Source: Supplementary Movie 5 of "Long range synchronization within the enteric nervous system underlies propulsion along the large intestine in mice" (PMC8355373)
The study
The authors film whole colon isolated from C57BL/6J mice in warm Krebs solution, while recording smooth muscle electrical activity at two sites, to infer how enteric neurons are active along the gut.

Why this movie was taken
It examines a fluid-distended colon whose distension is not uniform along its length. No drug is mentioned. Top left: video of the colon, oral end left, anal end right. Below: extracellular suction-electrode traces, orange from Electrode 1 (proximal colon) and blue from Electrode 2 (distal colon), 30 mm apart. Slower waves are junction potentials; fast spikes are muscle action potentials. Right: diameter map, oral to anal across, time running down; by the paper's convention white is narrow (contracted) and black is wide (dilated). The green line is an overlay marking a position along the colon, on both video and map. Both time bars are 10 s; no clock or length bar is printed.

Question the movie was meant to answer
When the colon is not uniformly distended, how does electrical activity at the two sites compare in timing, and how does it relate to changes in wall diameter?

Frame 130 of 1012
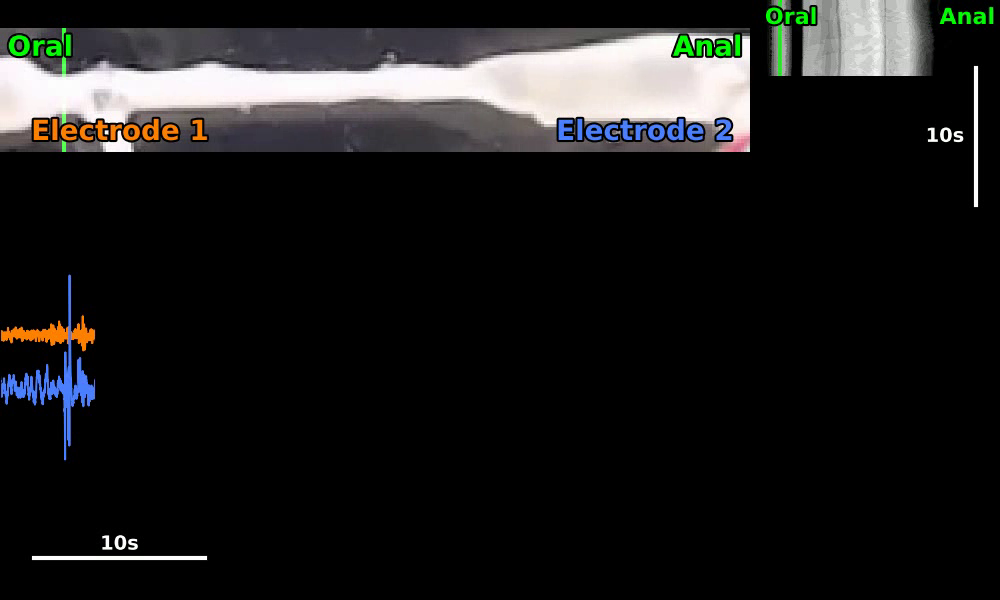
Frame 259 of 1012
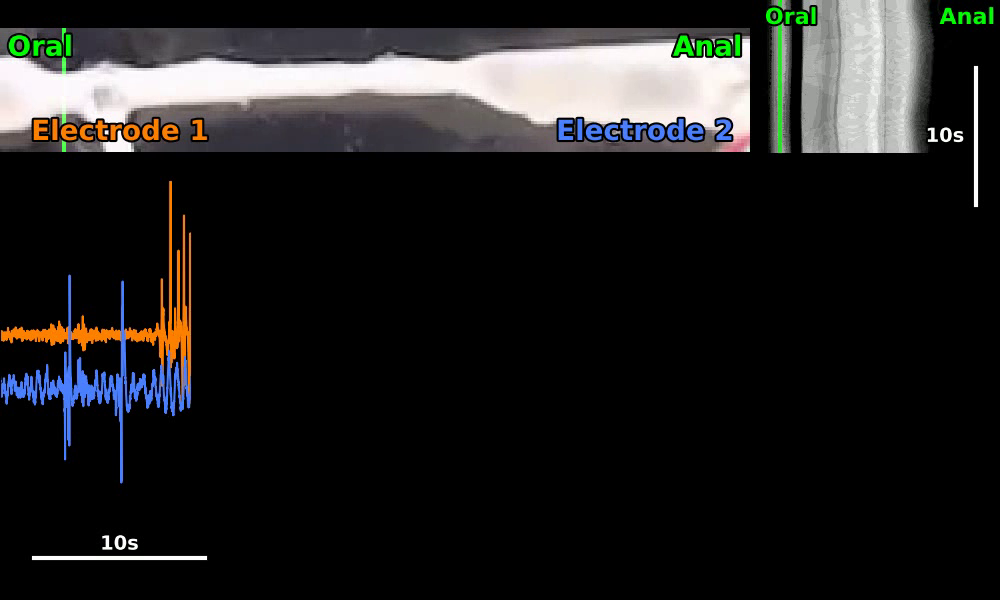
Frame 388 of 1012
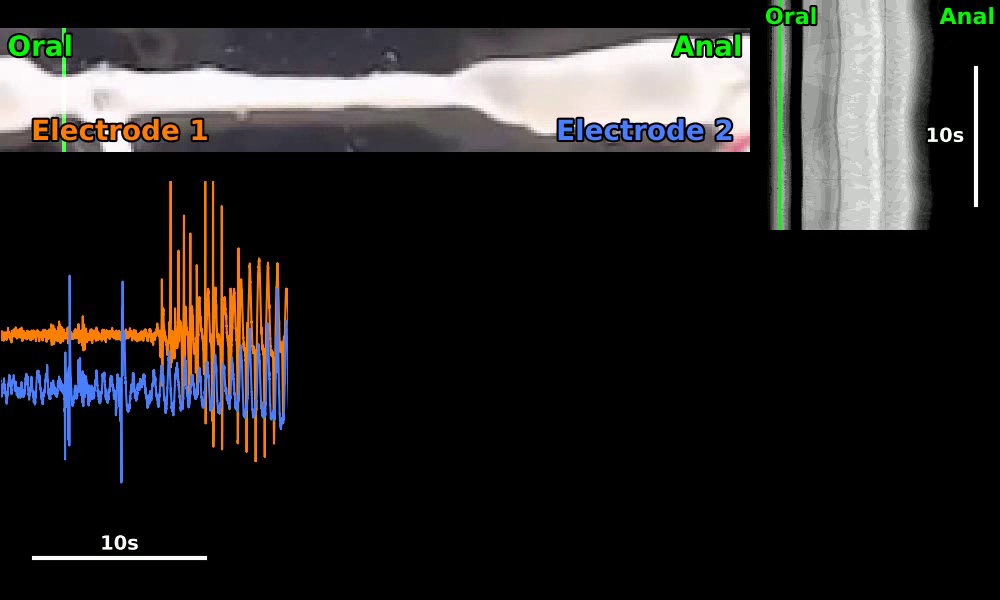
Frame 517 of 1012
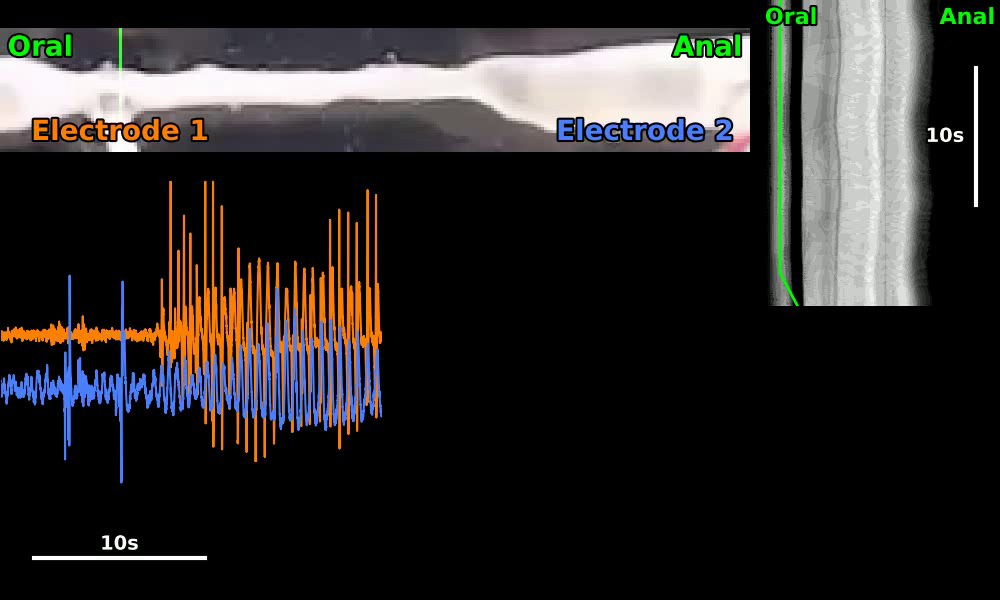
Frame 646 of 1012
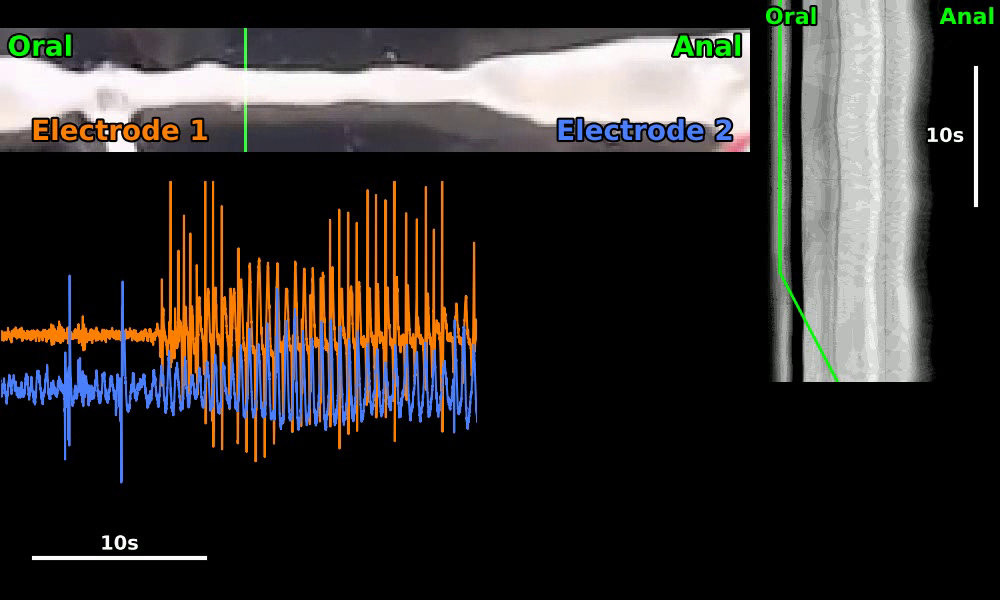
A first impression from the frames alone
Proximal spiking appears gated by the phase of a slow longitudinal sway. Seen: tall proximal spikes run from about 9 to 12.5 s and again from about 19 to 25.4 s, both while the distal shoulder and narrow wall slide anally or rest in the anal position. Spikes are smaller from about 14 to 18.5 s while the shoulder drifts orally, and they fail after about 28 s, around the next oral movement. The half-second rhythm continues through the 14 to 18.5 s lull, so what changes is spike height, not the rhythm. Inference: a slower process of about 10 s (longitudinal muscle, fluid pressure or slow pacemaker activity) may set proximal excitability on top of the shared neural rhythm. Proximal contraction could instead cause the sway, or wall movement could alter suction contact. Only about two and a half cycles are available.

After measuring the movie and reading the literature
Colon spikes fade with sway; cause unknown
In one recording of one mouse colon, sharp proximal muscle spikes faded for about five seconds and returned while the half-second rhythm went on, mostly in step with a slow back-and-forth movement of the gut (33 of 39 beats), but whether movement, contraction, the electrode or chance explains the match cannot be told.

No experiment here can separate cause from company: there is no passive-movement, pressure, length-clamp or intracellular control, and only two and a half sways in one recording.

When a mouse colon prepares to expel fluid, its nerves excite the muscle about twice a second. Each beat may carry a sharp spike. The first reader saw tall proximal spikes in two phases with a lull between, and proposed that a slow lengthwise sway gates them.

The lull is real. The upward spike fades from 130 px to around zero, then regrows through 17, 41, 58 and 115 px. The beat continues, slow waves persist, and distal potentials are larger (95 versus 58 px). A sharp downward deflection also persists, so what looked like smaller spikes are mostly slow waves and nearby muscle may not be silent.

The sway is real, and its direction matches spiking in 33 of 39 beats. I first judged this loose, because 16% of time shifts gave as strong a correlation. A direct count is firmer: the true alignment is the best of 57 shifts, and none of 38 rotations equals it. The rule was chosen after seeing the data, so this supports an association in one burst, no more.

Several measurements oppose gating. An off-scale spike comes during the fastest oral movement; fading and regrowth begin before the reversals. The anal movements at 0-3.3 s and after 30.4 s carry no proximal burst. A wall dot drifts opposite to the shoulder in the second tall phase.

Four readings remain. Recruitment around threshold, loosely tied to the sway (about 40%), is backed by spikes rising and falling in Movie 7 beside steady landmarks and shrinking to a notch in Fig. 3. Yet no other recording opened shows a clear lull with recovery (0 of 3). Contraction or common nerve drive moving the gut (25%) fits the zero-lag match; Fig. 10 draws nerve supply to both muscle layers. Electrode geometry (20%) fits the spot changing as spikes return, though regrowth starts first. Gating by sway, pressure or pacemaker is about 15%. A wider inverse rule between proximal spikes and distal potentials fails: rho -0.60 here, +0.78 in Movie 7.

The authors plot this stretch in Supplementary Fig. 3f-h to show synchrony; the passages I read mention neither lull nor sway. Rhythm with or without spikes is known (PMC7418536). What is left is one uncaused-for association, worth testing over many sways.

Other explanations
1. Proximal contraction, or a drive common to it and longitudinal muscle, moves the shoulder; about 25%. FOR: tall spiking matches shoulder direction best at zero lag, declining either side, as force producing movement might; position follows with rho 0.75 at +2 s, a best-of-many lag. AGAINST: sway at 0-9 s without proximal spikes; opposite drift of the dot; tall spikes at 27.2-27.7 s during oral movement.

2. Electrode contact or geometry; about 20%. FOR: the Electrode 1 spot moves about 6 px with early sway, and at 18.9-20 s shifts and changes appearance as spikes return (match 0.95 to about 0.70); spikes go from biphasic to mainly negative. AGAINST: regrowth starts about 17.4 s with the spot at 3.0 px and score 0.96; spot position rho 0.40, 19% of shifts as good; distal potentials change in the same window.

3. Sway, fluid pressure or slow pacemaker gates spikes; about 15%. FOR: 33 of 39 beats. AGAINST: the counterexamples above, two anal phases without a burst, one recording, no pressure or length record. In the paper, myogenic bursts in TTX recur every 31.5 s, not about 11 s.

4. Drawing: blue overlies orange and tops clip. It does not create the lull, which Movie 6 and Supplementary Fig. 3f also show.

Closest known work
Nearest: PMC8355373 (source, opened): the lull is plotted in Supplementary Fig. 3; the idea that junction potentials can occur with or without spikes is stated. Left as new: only the match of proximal spike height with shoulder direction, one burst, cause untested.
PMC7418536 (opened, passages): mouse colonic motor complexes have about 1.8 Hz muscle oscillations 'with or without action potentials'; same dissociation; no sway.
PMC9837477 (opened, passages): guinea-pig colon suction electrodes, AC for fast spikes and DC for junction potentials and slow waves; bears on waveform.
PMC10703907 (opened, passages): mouse jejunum, longitudinal before circular contraction, with pressure; nearest to a length or pressure mechanism; different organ, no muscle voltage in passages read.
PMC3796268 (opened, passages): intracellular slow depolarisation during mouse colon complexes; no sway.
PMC4021129 and PMC5900429: search openings only.

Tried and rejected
My first filing rested on the correlation test and called the match loose; the direct beat-count test went the other way and the verdict is changed. My claim that waxing and waning repeats in three recordings was narrowed, since the lull with recovery does not. A median-filter spike score missed thick-drawn spikes and was replaced by hand-merged peak heights. The first tracking script gave no output, rerun in a check. Width-profile shift failed its control on the main movie. Movie 3 template tracking broke, and its shoulder threshold ran 507-590 px because the whole gut changes width, so its sway is unmeasured. Bump tracking hits its limit after about 38 s and the dot jumps briefly at 26-28 and 33-35 s. Movie 3 spike height against distal potential: rho -0.38, p 0.07. Local width, electrode-to-dot distance and dot motion gave no strong match.

